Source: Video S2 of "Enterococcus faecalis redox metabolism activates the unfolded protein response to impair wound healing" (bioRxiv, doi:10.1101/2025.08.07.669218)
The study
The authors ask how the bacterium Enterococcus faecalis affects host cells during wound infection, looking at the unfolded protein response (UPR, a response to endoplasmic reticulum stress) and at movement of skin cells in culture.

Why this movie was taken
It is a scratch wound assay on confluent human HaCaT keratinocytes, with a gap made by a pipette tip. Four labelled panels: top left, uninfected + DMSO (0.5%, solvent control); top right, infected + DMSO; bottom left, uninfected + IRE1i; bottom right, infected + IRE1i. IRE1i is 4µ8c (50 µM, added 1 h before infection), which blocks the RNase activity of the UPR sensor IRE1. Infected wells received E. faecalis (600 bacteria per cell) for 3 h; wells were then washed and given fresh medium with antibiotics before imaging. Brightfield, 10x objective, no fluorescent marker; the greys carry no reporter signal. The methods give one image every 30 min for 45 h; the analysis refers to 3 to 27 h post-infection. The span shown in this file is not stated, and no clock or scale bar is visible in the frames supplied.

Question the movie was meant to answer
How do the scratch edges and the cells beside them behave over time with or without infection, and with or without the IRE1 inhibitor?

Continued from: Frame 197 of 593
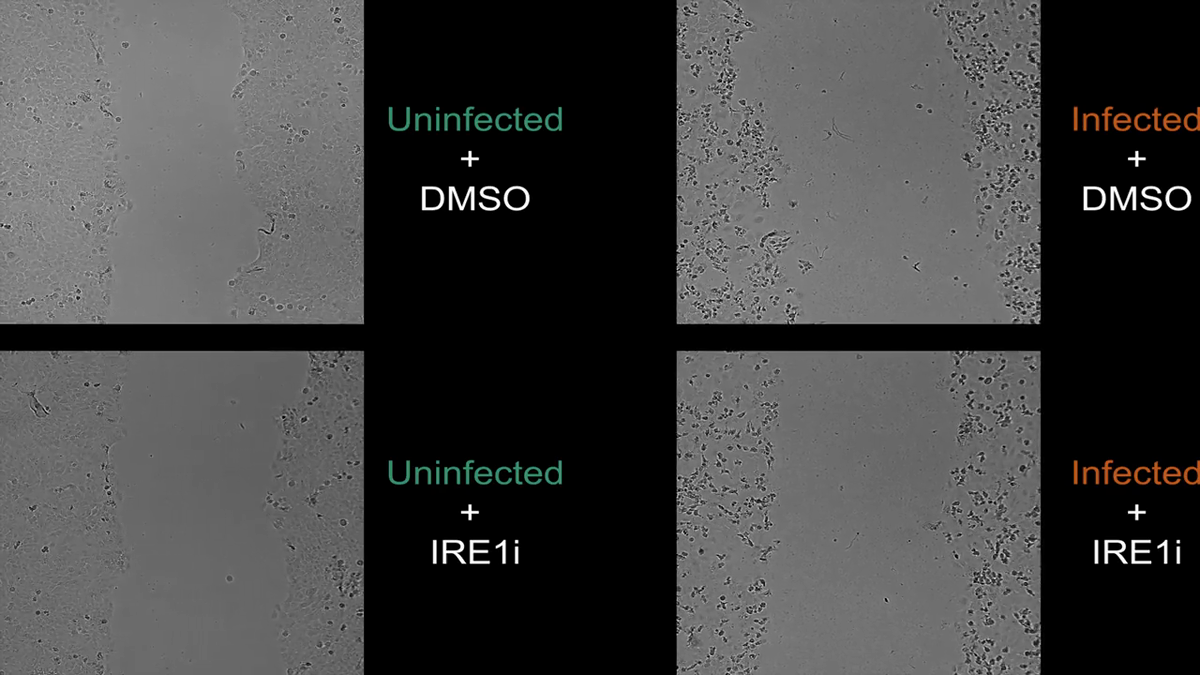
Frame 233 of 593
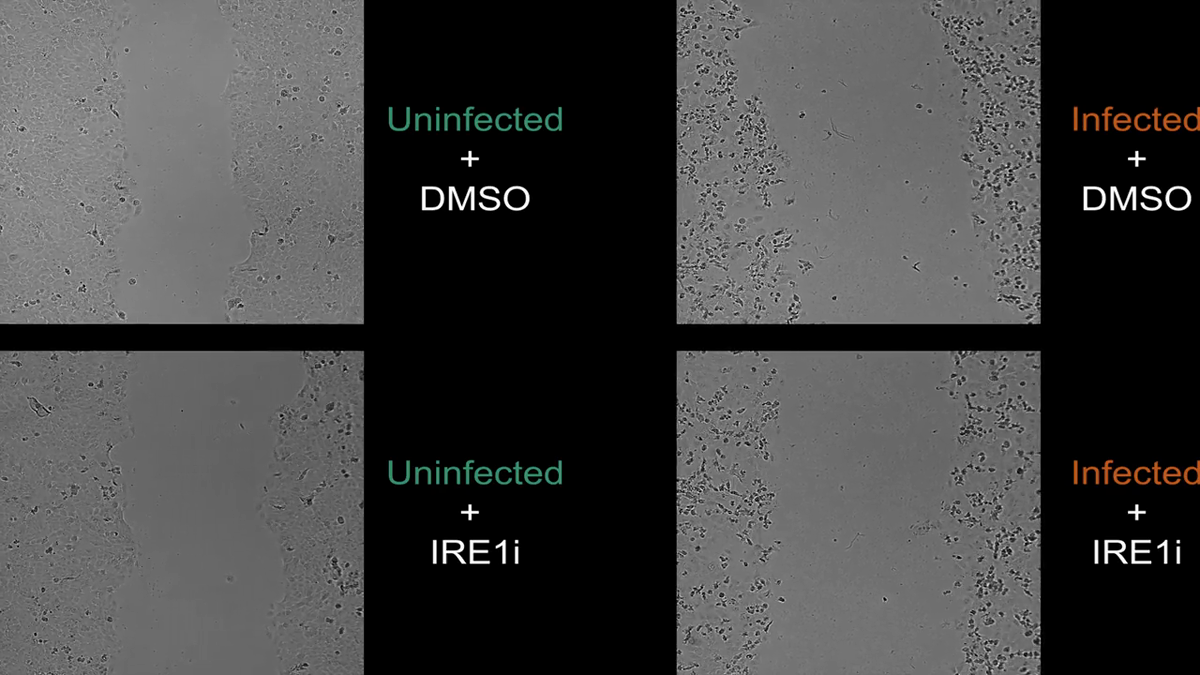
The healthy keratinocytes keep closing their gaps and are now clearing or overrunning wound debris, while infected + DMSO cells begin a slow, partial advance. In uninfected + DMSO, both margins move inward. The lower right front lies ahead of most of a debris strand that is now shorter and broken up, probably because leading cells crawl beneath it and pull it apart. In uninfected + IRE1i, the left front bulges past the dark clumps that lined it, and the right front also edges forward. Migration therefore continues with IRE1 RNase blocked.

In infected + IRE1i, compact bodies on the left flank gather into chains and tighter clusters, with wider pale patches between them, as infected + DMSO did earlier. Surviving cells may be sweeping dead neighbours together, but residual contraction is also possible. Neither margin advances, so this local rearrangement does not amount to rescue.

In infected + DMSO, both margins gain ground over most of their length, up to about one cell width, and the gap returns to roughly its starting width. Pale, flat cells lead the right edge and the flank behind it shifts with them, so some survivors can still migrate together. A few small bodies in the gap shift or appear abruptly, as expected of loosened cells rather than crawling ones.

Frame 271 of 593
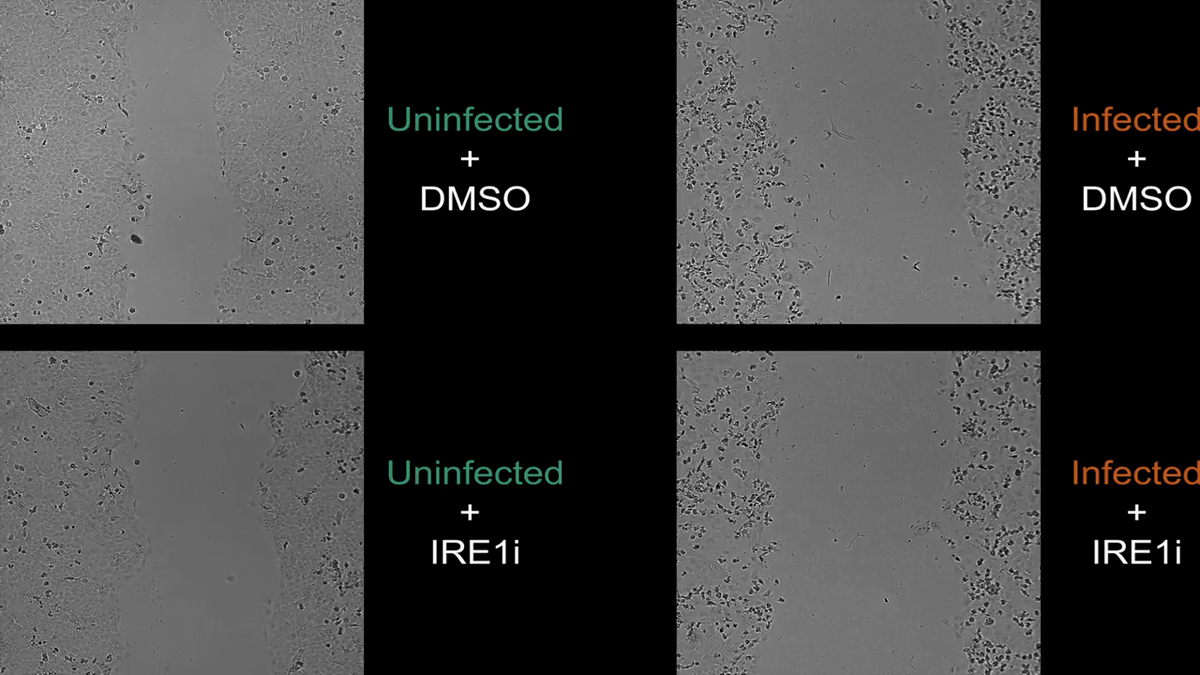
The uninfected keratinocytes continue closing as sheets, and in uninfected + DMSO the right front advances by about one cell width along most of its length. A sharp notch in it is rounded off, but the broad recess below the leading bulge moves forward in step with its neighbours and stays about as deep, so the lagging cells keep pace without catching up. The wound debris now lies at or just behind the edge. Uninfected + IRE1i also narrows from both sides, so migration persists with IRE1 RNase blocked. A large dark body crosses the DMSO left flank to the margin far faster than any cell there moves, so it is drifting debris rather than a crawling cell. More dark rounded bodies stand out on that sheet; they could be dividing or shed cells, though changed focus contributes.

In infected + DMSO, compact bodies on the right flank draw into tighter clusters with pale patches between them, as the left flank did earlier; infected + IRE1i does so mildly on its right. The right margin of infected + DMSO is now led by flat, pale cells that have moved up to about a cell width farther into the gap, so survivors are rebuilding a modest front there. Infected + IRE1i shows no such advance.

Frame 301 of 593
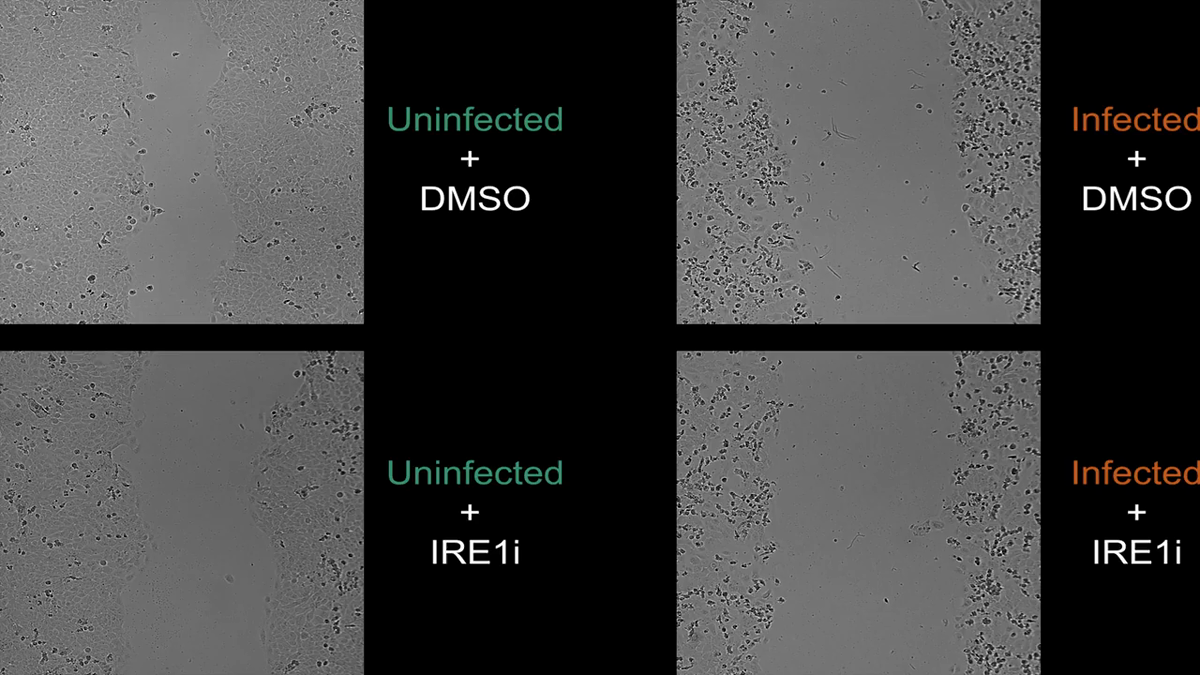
The uninfected keratinocytes keep inching inward as continuous sheets, and the infected + DMSO survivors follow far more slowly. In uninfected + IRE1i, cells fill a small recess in the upper right margin beside a debris-laden stretch. This concave front is probably being closed by spreading cells pulling on neighbours, so such local shape-levelling persists with IRE1 RNase blocked, although a larger recess above it remains. The last new image is reached partway through this interval and is then held, so the final stillness says nothing about migration.

In uninfected + DMSO, the margins advance by about half a cell width each, leaving well under half of the starting gap. The large dark body slides along the left margin and leaves the field, confirming drift. A dark cluster then appears abruptly on the right flank, with smaller bodies along the left margin and in the gap. Shed or dead material settling on the sheet explains this better than cells dying in place, because the cobblestone around it stays intact.

Infected bodies mostly hold position over this short interval. In infected + DMSO, flat cells with visible outlines now form a continuous border along much of the lower right margin, and the gap is slightly narrower than at the start. Infected + IRE1i has regained little or no ground.

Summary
At a free edge, keratinocytes normally spread over the substrate and pull their followers through junctions. No clock is shown. The file holds 49 images, one every six frames; at 30 min each this is 24 h, which fits the 3 to 27 h post-infection window. The last image is reached at about frame 289 and then held to the end.

All four sheets began intact. By frame 7 (0.5 h), the infected + DMSO edge may already have recoiled slightly. By frame 19 (1.5 h), its cells were contracting and separating, and infected + IRE1i cells followed more patchily. Infected + DMSO compaction was largely complete by about 2.5 h, while infected + IRE1i caught up by frames 69–197 (about 6–16 h). The infected + DMSO margins also pulled back, widening the gap by about 10% by 4 h. They then crept forward from about 12–14 h. Injury or death of the dark cells is likely but unproven.

The uninfected sheets barely moved for about 6 h and then sped up. By 24 h they had overrun wound debris and remained cobblestone. Uninfected + DMSO lost about 57% of its gap and uninfected + IRE1i about a third. Infected + DMSO ended about 4% narrower than it started, and infected + IRE1i stayed within about 4% of its start throughout.

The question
The movie answers this partly. It clearly shows that uninfected edges advance as cohesive sheets with followers moving too, whereas infected sheets collapse early (frames 13–31). In infected + DMSO the edge retracts and then recovers slightly, led by pale, flat survivors. 4µ8c delays or lessens the early collapse, and no edge retraction is seen with it, but it does not restore closure by 24 h.

Uninfected + IRE1i closed less than its control, even in absolute distance (about two thirds as far), so the drug alone may slow migration; there is one field per condition. The late creep of infected + DMSO is also missing with the drug. The movie does not show IRE1 activity, so the lack of rescue neither proves nor excludes a role for IRE1. It also cannot separate impaired motility from cell death.

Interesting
1. Infected sheets look intact at frame 1, then collapse by frame 19, after washing and antibiotics. A separate infected well (Video S1) collapses too, while a sheet exposed to the ΔEET strain (Video S4) stays mostly cobblestone and narrows its gap. So the injury probably depends on a bacterial product or activity, though delayed injury, persistent toxin and surviving bacteria all remain possible; E. faecalis can persist inside HaCaT cells despite antibiotics (PMC9017951). Live imaging with propidium iodide and a caspase reporter, plus bacterial counts and conditioned-medium transfer, would help separate these.

2. Pale, flat cells survive among compacted bodies. In infected + DMSO they lead a slow advance that carries dark bodies with it, clearest on the right flank, but no such advance appears with 4µ8c. Recovery may therefore need IRE1 RNase, or the wells may simply differ in survivors. I am fairly sure of the advance and unsure of the drug effect. Viability and E-cadherin labelling, single-cell tracking and replicate wells would test it.

3. Thin filaments are visible in both infected gaps by frames 25–28, and infected + DMSO gains more later. Pieces appear between one image and the next at nearly full length, while fine floor specks decline by about 40–55%. This favours settling or clumping of material over steady growth. No such filaments are evident in the uninfected gaps, and the Video S1 infected well has similar ones from its first frame. Bacterial chains, cell remnants or fibres are all possible. Fine specks also build up late on the uninfected + IRE1i floor, perhaps drug precipitate, debris or contamination. High-magnification imaging, bacterial and fungal stains, and culture could identify both.

